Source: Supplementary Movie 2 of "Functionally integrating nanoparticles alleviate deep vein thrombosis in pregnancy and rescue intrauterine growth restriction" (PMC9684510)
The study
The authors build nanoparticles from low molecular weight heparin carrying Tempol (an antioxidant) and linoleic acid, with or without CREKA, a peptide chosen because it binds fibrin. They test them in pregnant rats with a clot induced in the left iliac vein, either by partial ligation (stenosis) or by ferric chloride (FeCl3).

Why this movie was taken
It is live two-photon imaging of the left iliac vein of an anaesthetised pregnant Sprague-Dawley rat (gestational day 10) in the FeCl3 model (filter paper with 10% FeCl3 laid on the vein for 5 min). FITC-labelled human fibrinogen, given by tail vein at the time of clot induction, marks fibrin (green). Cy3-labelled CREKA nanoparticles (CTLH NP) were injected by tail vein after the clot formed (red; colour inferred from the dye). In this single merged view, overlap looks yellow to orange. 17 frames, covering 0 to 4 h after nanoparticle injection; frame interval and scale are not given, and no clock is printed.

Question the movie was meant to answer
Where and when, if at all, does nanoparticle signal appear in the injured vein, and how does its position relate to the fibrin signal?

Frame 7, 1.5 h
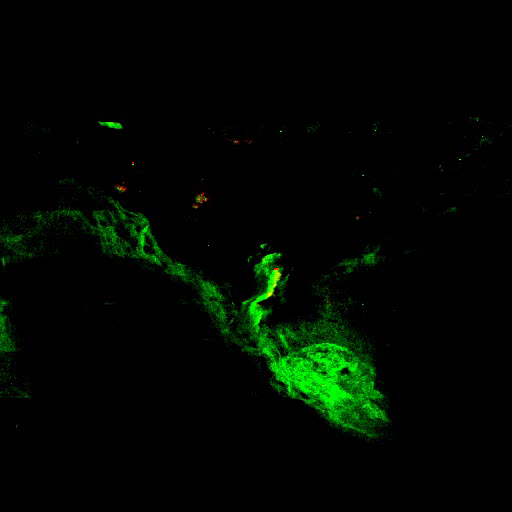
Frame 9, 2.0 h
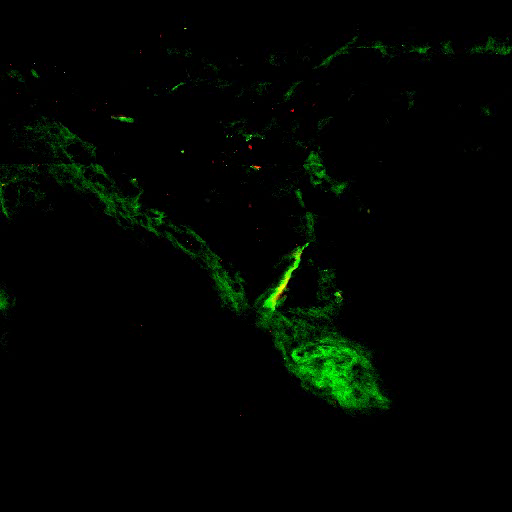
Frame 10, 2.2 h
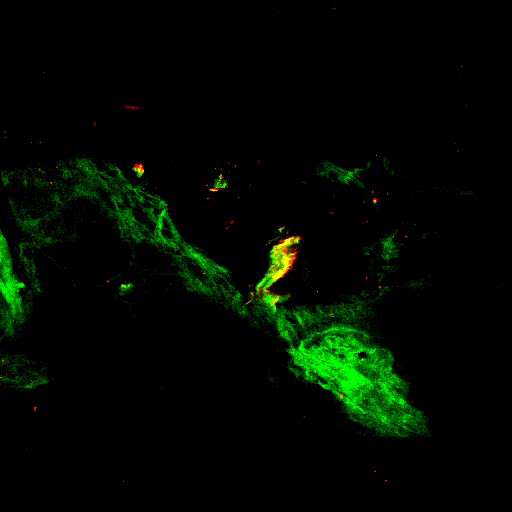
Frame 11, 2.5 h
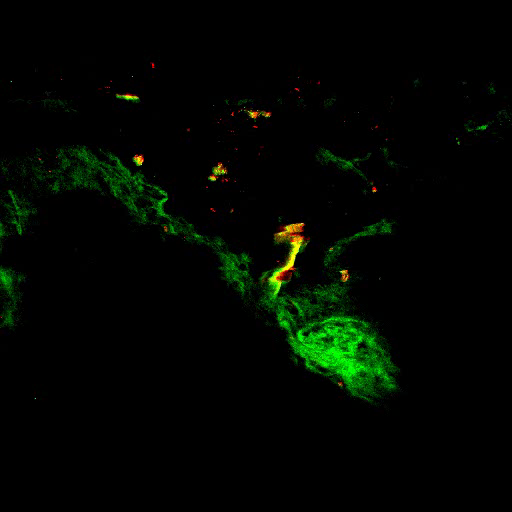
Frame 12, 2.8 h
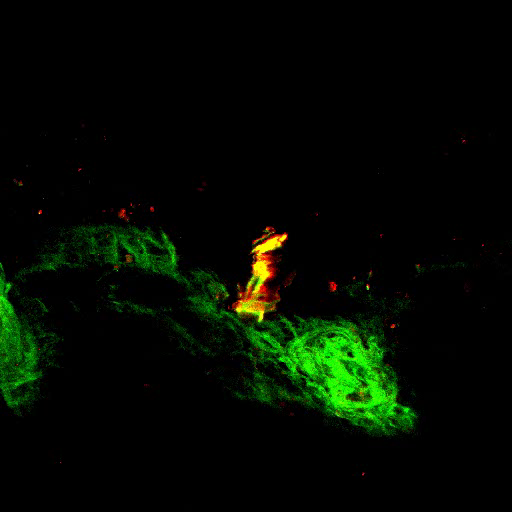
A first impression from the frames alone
A small strand captures nanoparticles more than an hour before the larger fibrin-rich mass next to it. Seen: Cy3 is absent from the strand at 1.2 h, lies along one edge at 1.5 h, covers much of it by 2.0-2.2 h and runs nearly end to end by 3.0 h. The adjoining mass, bright in FITC throughout, carries only isolated specks until 2.5 h. Fibrin brightness therefore does not predict capture. Inference: the strand may face residual flow or a side-branch lumen, be looser or younger, or hold more of the fibrin-fibronectin complex that CREKA recognises in other work. The one-sided start favours delivery along an exposed face, but tilt could mimic it.

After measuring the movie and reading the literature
One clot strand lights up before its neighbour
In one strand-and-clot pair in one rat, a thin fibrin-labelled strand showed visible nanoparticle signal about an hour before the larger clot beside it and stayed brighter, but clipped blacks and a change of image plane leave the true delay uncertain, and the paper's other movie shows no such order.

What cannot be tested comes first. The movie has no flow tracer, wall stain, depth stack or untargeted particle, so why one structure captures more is open. The order is seen in one strand beside one mass, in one of two movies.

Within that pair the observation is sound. The strand is labelled with fibrinogen from the start. Its red rises from about zero to 24 display units at 1.5 h, 110 at 2.2 h and 180 at 3.0 h; the mass stays at zero until 2.5 h, then climbs to 94 at 4 h. By area the strand leads by 0.9-1.2 h. At matched green the strand is redder in 20 of 20 comparisons in frames 7-11; in the brightest bin it has 57 to 174 units against -1 to 2 in the mass. Fibrin brightness therefore does not explain the difference. A few faint red pixels precede 1.5 h in the strand.

Red begins on one side of the strand and is nearly centred by 2.2 h. Delivery along an exposed face would do this; so would a tilted sheet.

Several measurements count against a simple 'an hour earlier'. Blacks are clipped, so slower filling must look late, and my noise test for this was inconclusive. The texture of the mass changes between frames 11 and 12, just as it first reddens. Against that being all, frame 10 matches frames 13-14 yet is red-negative, and the rise continues afterwards. Mass red follows green, as leakage would, but at equal green the mass is redder than the tract. Small size is no rule: only 2 of 22 small fibrin-labelled objects in the upper field carried red at 2.0 h.

Movie 1 does not repeat the order. There the compact mass loads from about 1 h while equally green bands stay near zero (mass 141, bands about -1 at frame 8). Only unequal red at equal green is shared, and some of that green may be wall or collagen, as may the strand.

The paper says the signals co-localise in a time-dependent manner. Its Supplementary Fig. 30e already shows the strand as the brightest nanoparticle structure at 4 h. Transport limits in fibrin and surface labelling of clots are known. What remains new is the visible order in this pair; my search was limited.

I judge greater capture by this strand about 80% likely, a truly earlier start about 45%, and better access as its cause about 50%. A depth stack with a flow tracer and untargeted particles would decide.

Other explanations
1) Same start, lower rate, hidden by black clipping (about 35% as full account of the LAG; does not remove the difference in capture). For: zero backgrounds; linear rise from threshold. The pooled noise fit suggests a hidden offset (151, interval 89-281), but its within-frame slopes are flat or inconsistent, so this test neither supports nor excludes it.
2) Change of plane or settings at frame 12 (about 15% as main cause of the mass's late onset; very likely sharpened it). For: texture break at 11/12, step in both strand and mass. Against: frame 10 matches 13-14 and is red-negative; rise continues within 12-17.
3) FITC leakage with rising red gain, for the mass only (about 10%). For: red follows green, slope 0.15 to 0.50. Against: matched-green red differs between mass and tract (89 and 61 at green 110-160, 4 h) and Movie 1's bright bands are near zero at frame 8. If true, the mass captures less still and the strand contrast grows.
4) The strand is wall, collagen or cell-rich tissue rather than clot (about 25%; can coexist with any of these). It was green before it was red, but two-photon green can include autofluorescence or second harmonic. This would meet the first reader's own refutation and cannot be tested here.
5) More fibrin-fibronectin, younger or looser fibrin in the strand (about 20% as main cause): untested.

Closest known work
Nearest: PMC9684510 (source, opened): the same experiment; its Supplementary Fig. 30e already shows the 4 h inequality. Left as new: only the order and size of the visible lag, in one pair.
PMC9985238 (CREKA review, opened): CREKA binds fibrin-fibronectin complexes; a CREKA probe in rat jugular thrombosis had maximum fluorescence 45-105 min after injection. Same: targeting and a delay of similar order; differs: whole-thrombus signal in the passages read.
PMC9826519 (opened): platelet-targeted particles strongly label the clot surface; the core could not be read because of haemoglobin quenching. Same: accessible surface is labelled; differs: ex vivo, other ligand.
PMC3681659 (opened): protein transport in fibrin depends on permeability and flow; cites limited entry of plasma-borne molecules into dense thrombus core. Differs: no targeted particles.
PMC9889369 (not opened; search abstract only): thrombi are heterogeneous.

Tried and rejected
'Small structures load early': rejected, most small FITC objects in frames 8 and 9 had no Cy3 (2 of 7, 2 of 22); I drop my earlier use of early spots as support. Photon-noise estimate of hidden offset: inconclusive. Censored fit of mass red suggests a jump at frame 12, inseparable from the plane change. One fixed bleed-through ratio: rejected by matched green. Fall of strand green (sum 233k at frame 1, 154k at frame 16): quenching, energy transfer, lysis and tilt not separable. Movie 1 as a repeat: failed for order.

